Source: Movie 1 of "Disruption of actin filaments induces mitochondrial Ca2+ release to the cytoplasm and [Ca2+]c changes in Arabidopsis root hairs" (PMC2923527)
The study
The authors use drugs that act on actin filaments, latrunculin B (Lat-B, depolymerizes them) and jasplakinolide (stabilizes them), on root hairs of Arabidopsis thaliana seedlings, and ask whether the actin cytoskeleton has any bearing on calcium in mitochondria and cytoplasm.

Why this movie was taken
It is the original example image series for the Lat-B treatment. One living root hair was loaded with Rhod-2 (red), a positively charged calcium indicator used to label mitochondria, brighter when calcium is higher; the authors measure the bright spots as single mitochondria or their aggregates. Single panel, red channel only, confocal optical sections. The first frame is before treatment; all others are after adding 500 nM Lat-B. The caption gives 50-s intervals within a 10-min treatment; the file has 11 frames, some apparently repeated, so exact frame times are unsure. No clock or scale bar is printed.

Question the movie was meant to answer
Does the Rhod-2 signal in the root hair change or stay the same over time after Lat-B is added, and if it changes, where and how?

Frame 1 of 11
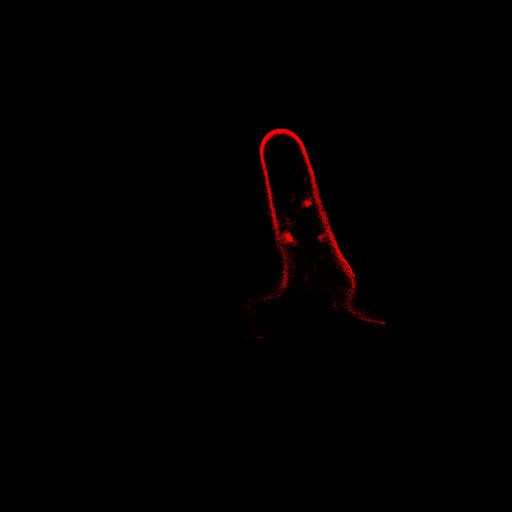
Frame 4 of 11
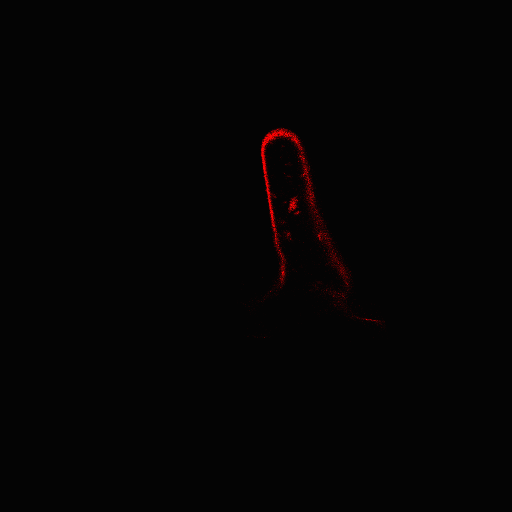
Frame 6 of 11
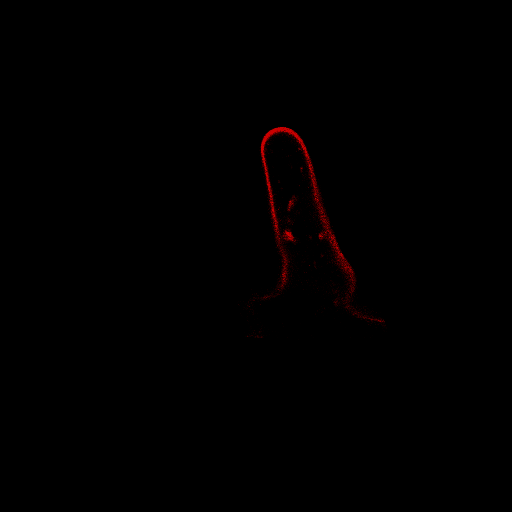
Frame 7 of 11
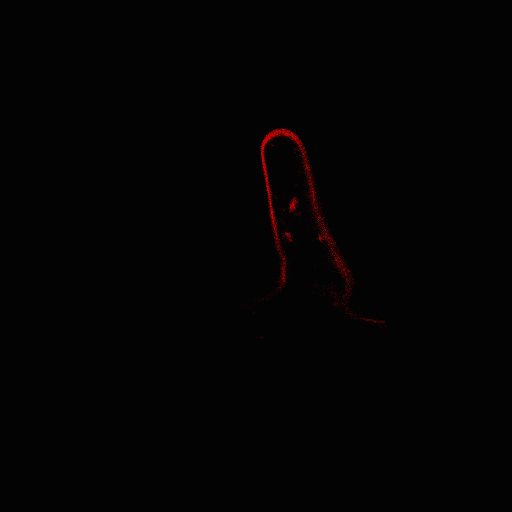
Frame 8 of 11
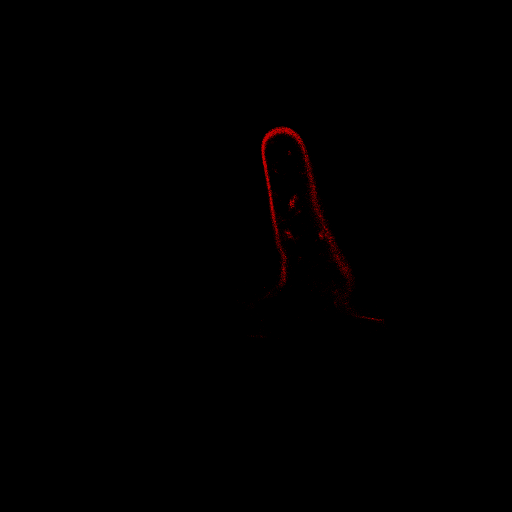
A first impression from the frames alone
Rhod-2 aggregates end up dimmer than the wall, with no lasting gain elsewhere in the hair. Seen: in frames cut near the full width, the basal pair and the wall have all fallen to about 70-75% of their start at frame 6. My earlier notes put frame 11 at about a third (clump), a half (partner) and 60% (wall). The loss beyond the wall's therefore appears late and inside the cell. Known: Rhod-2 in mitochondria dims when matrix calcium falls, but also when dye leaks after depolarisation. Inference: after Lat-B, mitochondria may slowly release calcium. A single-channel dye with no untreated control cannot separate that from dye loss, faster bleaching or depth.

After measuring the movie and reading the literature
Dye spots fade beyond the wall, cause unclear
In one root hair given an actin-breaking drug, all three calcium-dye spots followed end dimmer than the fading cell edge, but that extra loss is clear of focus shifts in only one frame, so its cause cannot be told.

What cannot be tested comes first: there is no control movie, no calcium-insensitive marker and no z-stack, so the cause of the dimming is open. The evidence is one hair, three aggregates and eleven frames.

Rhod-2 brightens with calcium, and the authors read bright spots as mitochondria or their aggregates. The first reader said two basal aggregates fade with the hair's edge until frame 6, then fade more, with no lasting gain elsewhere. The numbers hold: at frame 6, clump, partner and wall stand at .67-.71, .66-.67 and .70 of their start; at frame 11 at .33-.34, .41-.42 and .59. Measured sixteen ways against the edge, all three aggregates are below it at frame 11: median .58 for the clump, .73 for the partner, .28 for the upper one. That supports the reader.

"Late" is less secure. The clump's excess is already deep at frames 3-5, vanishes at frame 6 (.91) and returns. It follows the hair's width (median rho .89), a sign of depth, and not frame number; the upper aggregate behaves oppositely. Focus therefore governs much of the time course. It does not neatly explain frame 11, the widest section, where the clump should be bright and is not. So a real end loss of mitochondrial dye signal is about an even bet, resting on one frame.

The edge itself ends at .53-.65 in four of four references. The edge is not made of the spots, so its fade need not be mitochondrial calcium release; bleaching, dye loss and detection drift are untested. This shared fade equals about half of the clump's loss, more of the partner's and less of the upper one's. The lumen shows no lasting gain, but black clipping would hide a dim one.

The paper already reports the effect. It gives a 65% Rhod-2 fall at 10 min with this movie as the example, falls at tip, shank and base, and DMSO, buffer and cyclosporin A controls near .9-1.0. It also reports depolarisation and pore opening, which by my inference do not separate calcium loss from dye escape. Cytosolic dyes rise, then decline. A bright outline also appears in its MitoTracker image, but not in its Rhod-2 figure.

A review repeats the claim, and a motility study notes mitochondria leaving focus under another actin drug. No independent ratiometric test surfaced.

Verdict: real dimming, already published. What remains is a caution about the example movie.

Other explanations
- Mitochondrial calcium release through the permeability pore (authors' reading), about 35% as a contributor to the frame 11 excess. For: the paper's Lat-B Rhod-2 curve falls to about .4 at 10 min while DMSO, buffer and cyclosporin A stay near flat; calcein falls. Against: single-wavelength dye; 4 of 4 edge references also fade; at frame 6 the two basal spots are back near the edge (.91, .94).
- Escape of Rhod-2 from depolarised or permeabilised mitochondria, about 30%, not separable from the above. For: JC-1 falls to 65% at 1 min; pore passes solutes up to about 1500 Da as the paper describes. Against: no lasting lumen gain, though clipped.
- Residual focus or aggregate movement at frame 11, about 40%. For: sharper right wall, wider outline; the upper peak sits at x=307 in frames 1-2 and 290-293 later, so identity is inferred. Against: the clump is brightest in wide sections, so frame 11 should favour it.
- Black clipping: simulated offsets leave the clump at .96-1.05 but can bring the partner to .72-.77 at 45 grey levels. It could account for the partner, not the clump; for the upper aggregate, from frame 6 it gives .62 to .50, not .25.
- Exact repeated frames: rejected.
Likelihoods overlap because contributors can act together.

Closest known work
- PMC2923527 (source, opened): nearest. Same dye, drug, cell and direction, with vehicle controls. What is left: the edge's own fade and the plane dependence in the example movie, which the text read does not mention.
- PMC6471457 (review, passages opened): restates the source's claim; no dye-artefact test in the passages read.
- PMC2694364 (passages opened): Lat-B stops mitochondrial movement in Arabidopsis root hairs; under Jas, mitochondria wiggle in and out of the focal plane. No mitochondrial calcium in the passages read.
- PMC8818789 (passages opened): Rhod-2 in cardiomyocyte mitochondria, with compartmentalisation validated; different cell, no Lat-B.
Searches 17, 18, 19, 22, 23, 28 and 29 surfaced no independent repeat with a ratiometric matrix sensor.

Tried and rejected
- My first draft said the shared fade explains most of the dimming and that the partner's excess is an artefact of measurement. Corrected: the fade is about half of the clump's loss, and the partner is below .8 of the edge at frame 11 in 14/16 versions.
- Progressive late loss of the clump: rejected (median rho with frame -.12).
- Plane alone for frame 11: not accepted, because the clump is dim in the widest section.
- Exact duplicates: none.
- Drift: the full-frame correlation drop at frame 11 (.48) is mostly shift (.94 after registration).
- Right wall as a reference: unusable, .33 at frame 4 and .55 at frame 11.
- Black clipping: cannot explain the clump.
- One script stopped on a library argument; rerun.

